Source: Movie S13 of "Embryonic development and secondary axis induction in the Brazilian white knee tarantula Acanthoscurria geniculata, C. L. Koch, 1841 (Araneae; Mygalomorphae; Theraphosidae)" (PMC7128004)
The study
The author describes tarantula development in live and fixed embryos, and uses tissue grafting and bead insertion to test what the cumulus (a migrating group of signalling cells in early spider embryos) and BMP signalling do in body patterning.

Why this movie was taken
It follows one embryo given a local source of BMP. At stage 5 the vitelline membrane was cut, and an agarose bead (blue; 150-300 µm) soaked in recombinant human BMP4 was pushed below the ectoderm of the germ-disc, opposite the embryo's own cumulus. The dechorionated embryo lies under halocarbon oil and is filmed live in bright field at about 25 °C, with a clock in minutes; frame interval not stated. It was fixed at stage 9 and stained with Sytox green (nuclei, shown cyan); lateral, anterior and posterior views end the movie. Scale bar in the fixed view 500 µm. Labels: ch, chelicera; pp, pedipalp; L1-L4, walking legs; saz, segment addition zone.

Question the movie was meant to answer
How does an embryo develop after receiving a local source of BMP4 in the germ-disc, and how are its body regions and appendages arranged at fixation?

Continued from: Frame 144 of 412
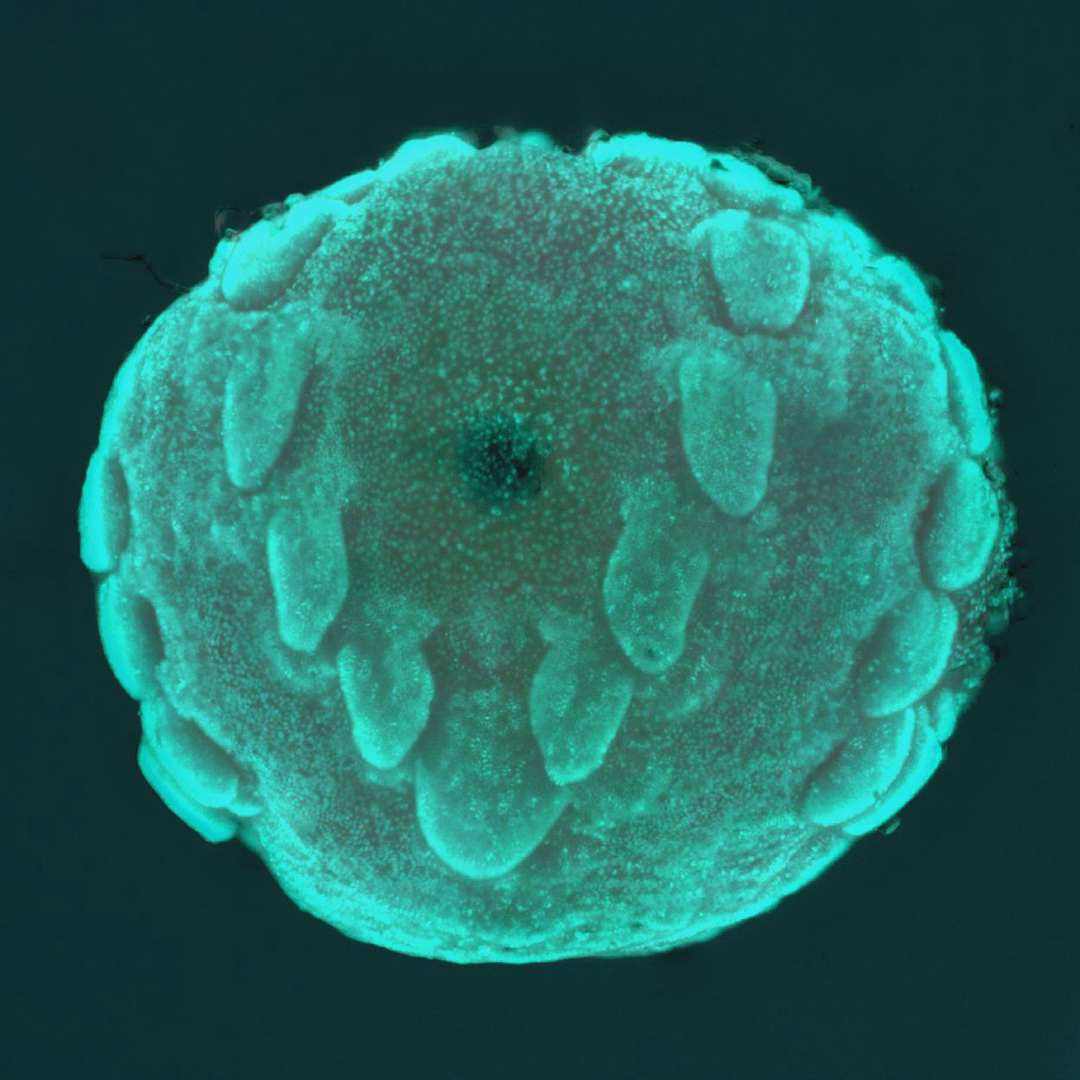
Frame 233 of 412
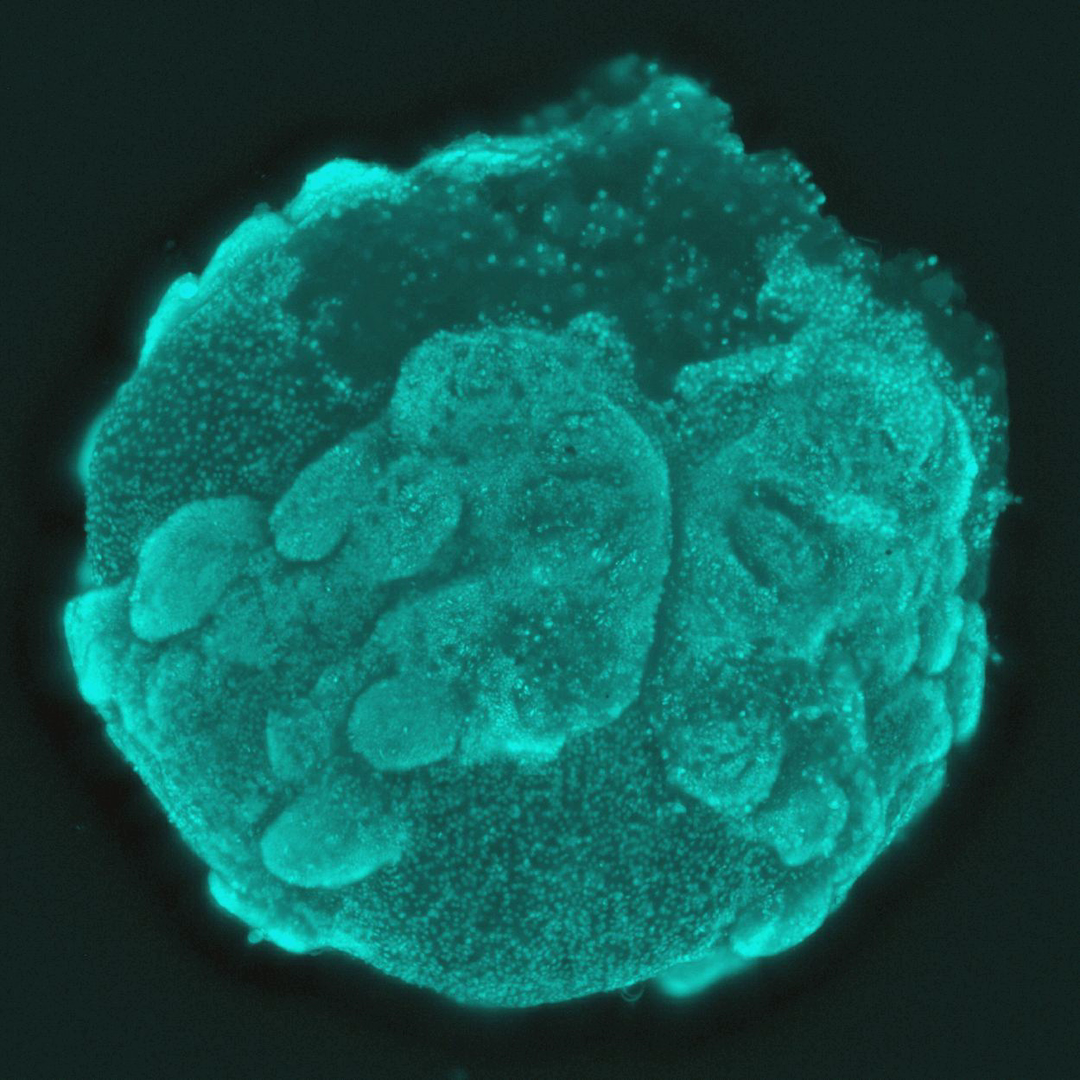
This fixed embryo carries two limb-bearing germ bands with an extra dorsal field between them, the outcome expected if local BMP can dorsalise tissue that would otherwise become ventral. The author's labels place the bead at the dark spot inside this ectopic field, consistent with it having been the source, and name the unpaired posterior bud a fused L4. The ectopic field tapers and ends ahead of it, so the facing L4 primordia of the two germ bands probably lacked dorsal tissue to keep them apart and merged.

The embryo is now seen from another side, probably anterior, so no development has occurred between views. Two broad, densely nucleated lobes, probably two heads, meet at a groove, each with rounded limb buds, presumably chelicerae and pedipalps. Sparse-nucleated tissue borders them on one side and part of the other, as two dorsal fields would. The ragged, almost cell-free patch beside the heads is probably exposed yolk, from damage or incomplete covering.

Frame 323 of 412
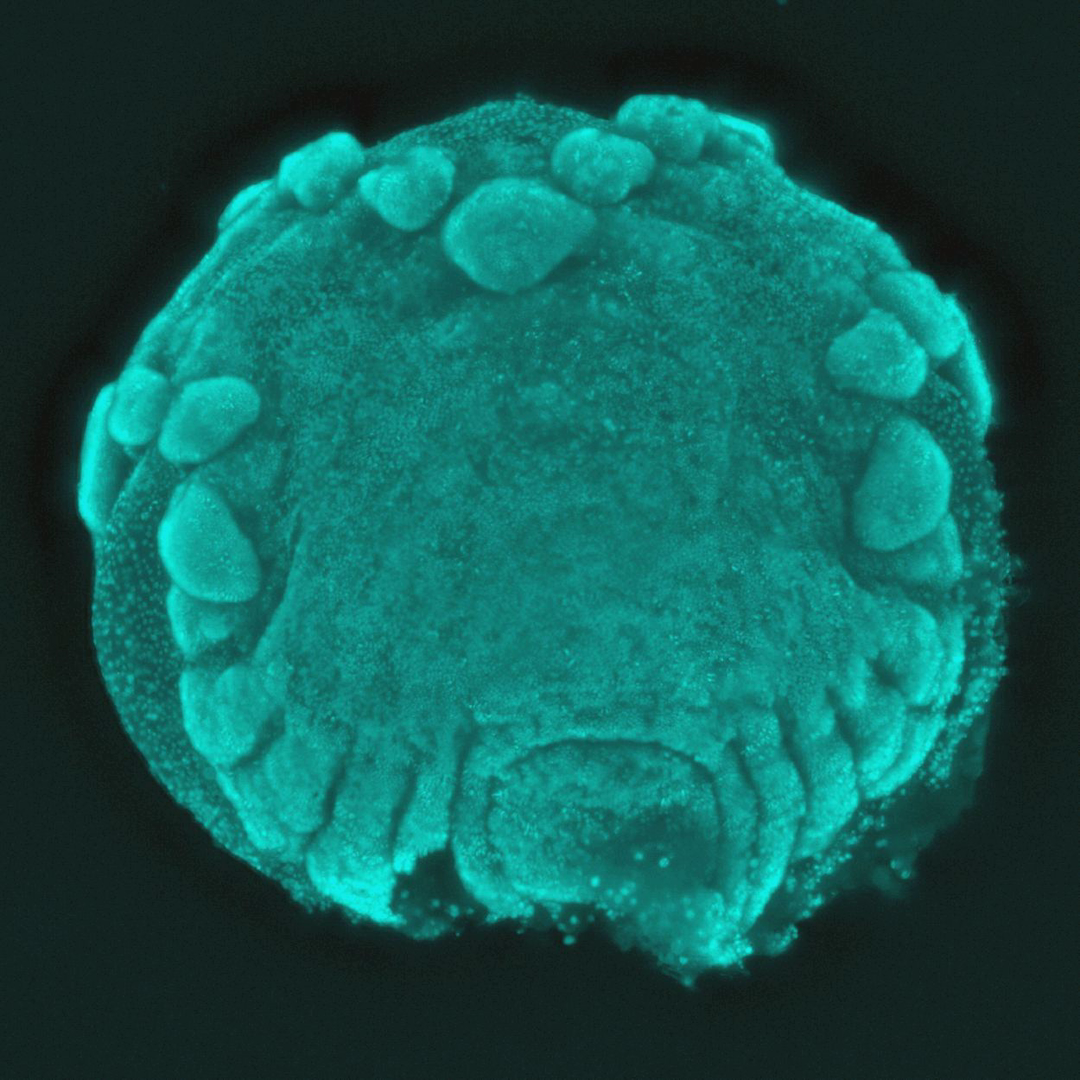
The embryo has doubled its front but apparently kept one rear end. The author's labels on the anterior view confirm two heads, each with a stomodaeum (st, the forming mouth) and chelicerae, on either side of the ectopic dorsal field. The fixed embryo is then turned to what is probably its posterior, so no development separates the views.

Here the two germ bands run into a single broad, densely nucleated sheet, probably shared ventral tissue. The large unpaired limb bud is probably the fused L4, at the tip of the sparse ectopic field, with separate limb rows on both flanks. Opposite it, furrows flank one oval plate, probably opisthosomal segments beside a single saz.

The twinning is therefore partial. BMP4 probably split the tissue near the bead without duplicating the posterior centre of the disc, although limited BMP range or timing could also explain this. The ragged gap beside the plate is probably damage exposing yolk.

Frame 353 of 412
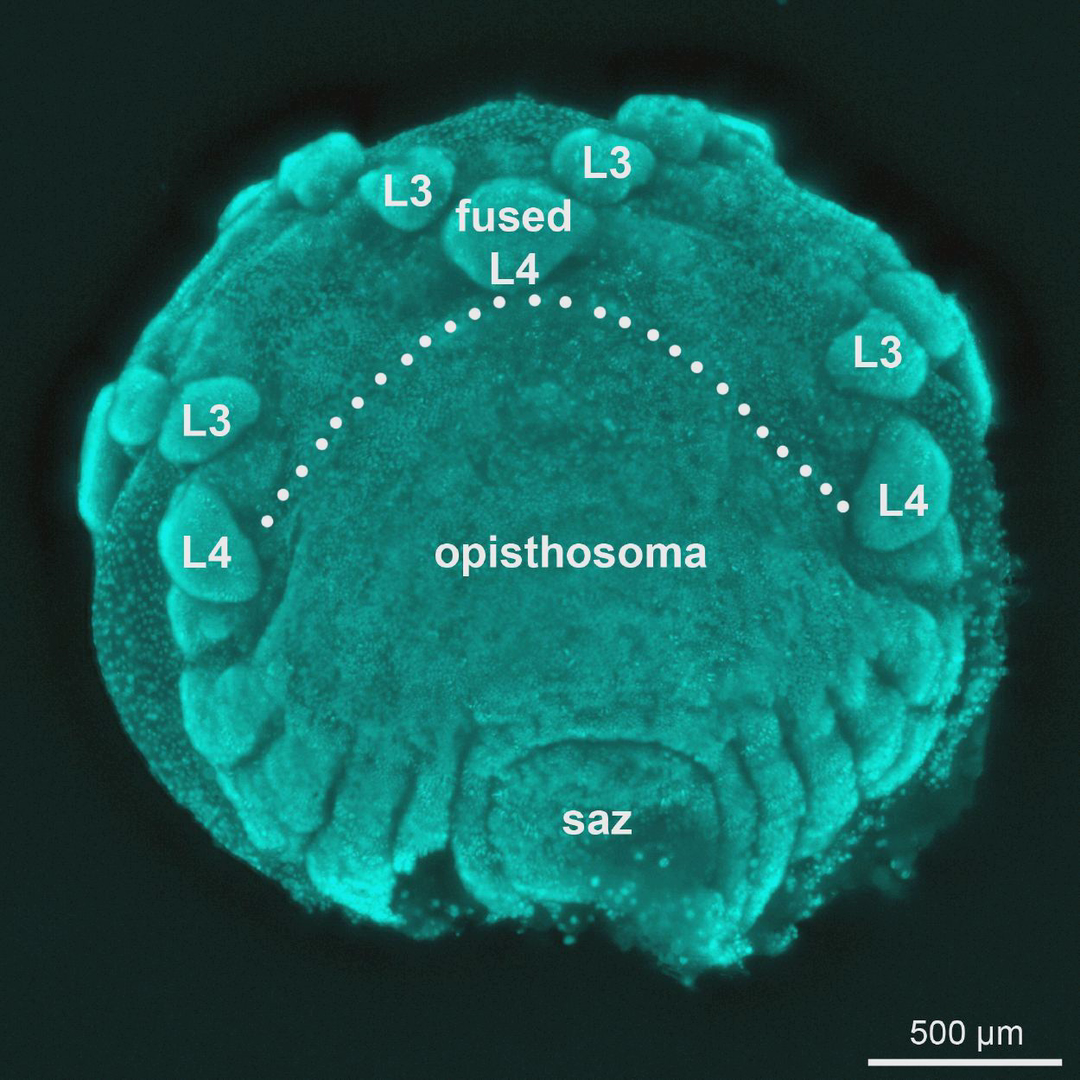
The embryo itself is unchanged, since this is the same fixed view with the author's labels added. They confirm a fused L4, four separate L3 buds and one saz, and they name the broad sheet between as a single opisthosoma. The dotted line, running from one outer L4, just behind the fused L4, to the other outer L4, apparently marks the boundary between prosoma and opisthosoma.

Twinning therefore affects the prosoma and ends at its rear. Each twin has its own L3 pair, but their facing L4s share one bud, and behind it the outer flanks serve as the two sides of a common opisthosoma. Only part of the broad sheet I called shared ventral tissue is thus opisthosomal, with the two prosomal germ bands ahead of the line.

The BMP4 probably acted on germ-disc tissue fated for the prosoma, sparing the posterior centre. Fate mapping in the house spider places the head at the disc's rim, the thoracic region between, and the opisthosoma at its centre (PMC7128006), which fits a bead placed off-centre. Because opisthosomal segments are added later from the saz, one saz would build one opisthosoma. Limited ligand range and fading supply remain possible explanations.

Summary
BMP signalling from the cumulus normally makes nearby germ-disc ectoderm dorsal, and the germ band forms on the side away from it. Here a BMP4 bead gave the opposite side a second dorsalising source. At the start a pale patch, probably the native cumulus, lay about 170 degrees round the primary thickening from the bead. It faded against the flank and was gone by about 7-8 h, and yolk granules appeared in its place, probably as the native dorsal field opened. From about 14 h the pale posterior tissue moved toward that side, and between about 30 and 50 h most of the embryo shared the movement while the bead lagged. The ring at the wound, gone by 510 min, was probably a fluid drop.

Pale patches became rounded bodies at about 42-50 h and grew until filming ended at 4260 min (71 h). They were limb buds: two rows flanked the bead and converged on one unpaired bud, with a further row beyond, in the same arrangement as in the fixed embryo. At stage 9, fixed at an unstated time but probably soon after, the embryo has two heads, four limb rows and an ectopic dorsal field around the bead. The facing L4s share one bud, and a single opisthosoma ends in one saz. BMP4 probably split the prosoma while sparing the posterior centre.

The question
The movie answers most of the question. Live frames 1-17 show the native cumulus fading, and frames 85-143 show limb rows arising on both sides of the bead. The opening of the ectopic dorsal field itself is not seen clearly, because no margin can be traced in bright field. Frames 144-233 show this field, labelled as containing the bead, bordered by limbs of two germ bands. By frame 323 the anterior view has confirmed two heads, each with a stomodaeum and chelicerae. Frame 353 shows four L3 buds, two outer L4s, one fused L4, one opisthosoma and one saz, so this is partial, mainly prosomal, twinning. This supports BMP4 being able to induce dorsal fate, but it is one embryo without a control bead here.

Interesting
1. Twinning stops at L4. In the companion movie of a grafted cumulus, four separate L4s are labelled, so that ectopic field reached further back. A cumulus may supply more, longer or better placed signal than a bead, or the posterior centre may resist BMP4. The pattern is certain, the cause a guess from one embryo of each kind. Vary bead position, dose and timing, and stain for phosphorylated Mad and saz markers.

2. The opisthosoma has clear furrows on its flanks but a broad, apparently unfurrowed middle (frame 353). Two ventral midlines may merge there, leaving excess ventral tissue. I am moderately sure of the observation, less of the explanation, because shallow furrows could be missed. Stain for *sog*, a ventral midline marker such as *single-minded*, and *engrailed*.

3. The distance from the bead to the nearest limb row grew from about 2.1 to nearly 3 bead widths between about 30 and 50 h (frames 60-101). The ectopic field may have been spreading around the bead, or posterior tissue may have been pulling away from it. I am fairly sure of the widening, unsure of the cause. Film embryos with labelled nuclei, carrying either a BMP4 or a control bead, and track cell density around the bead.

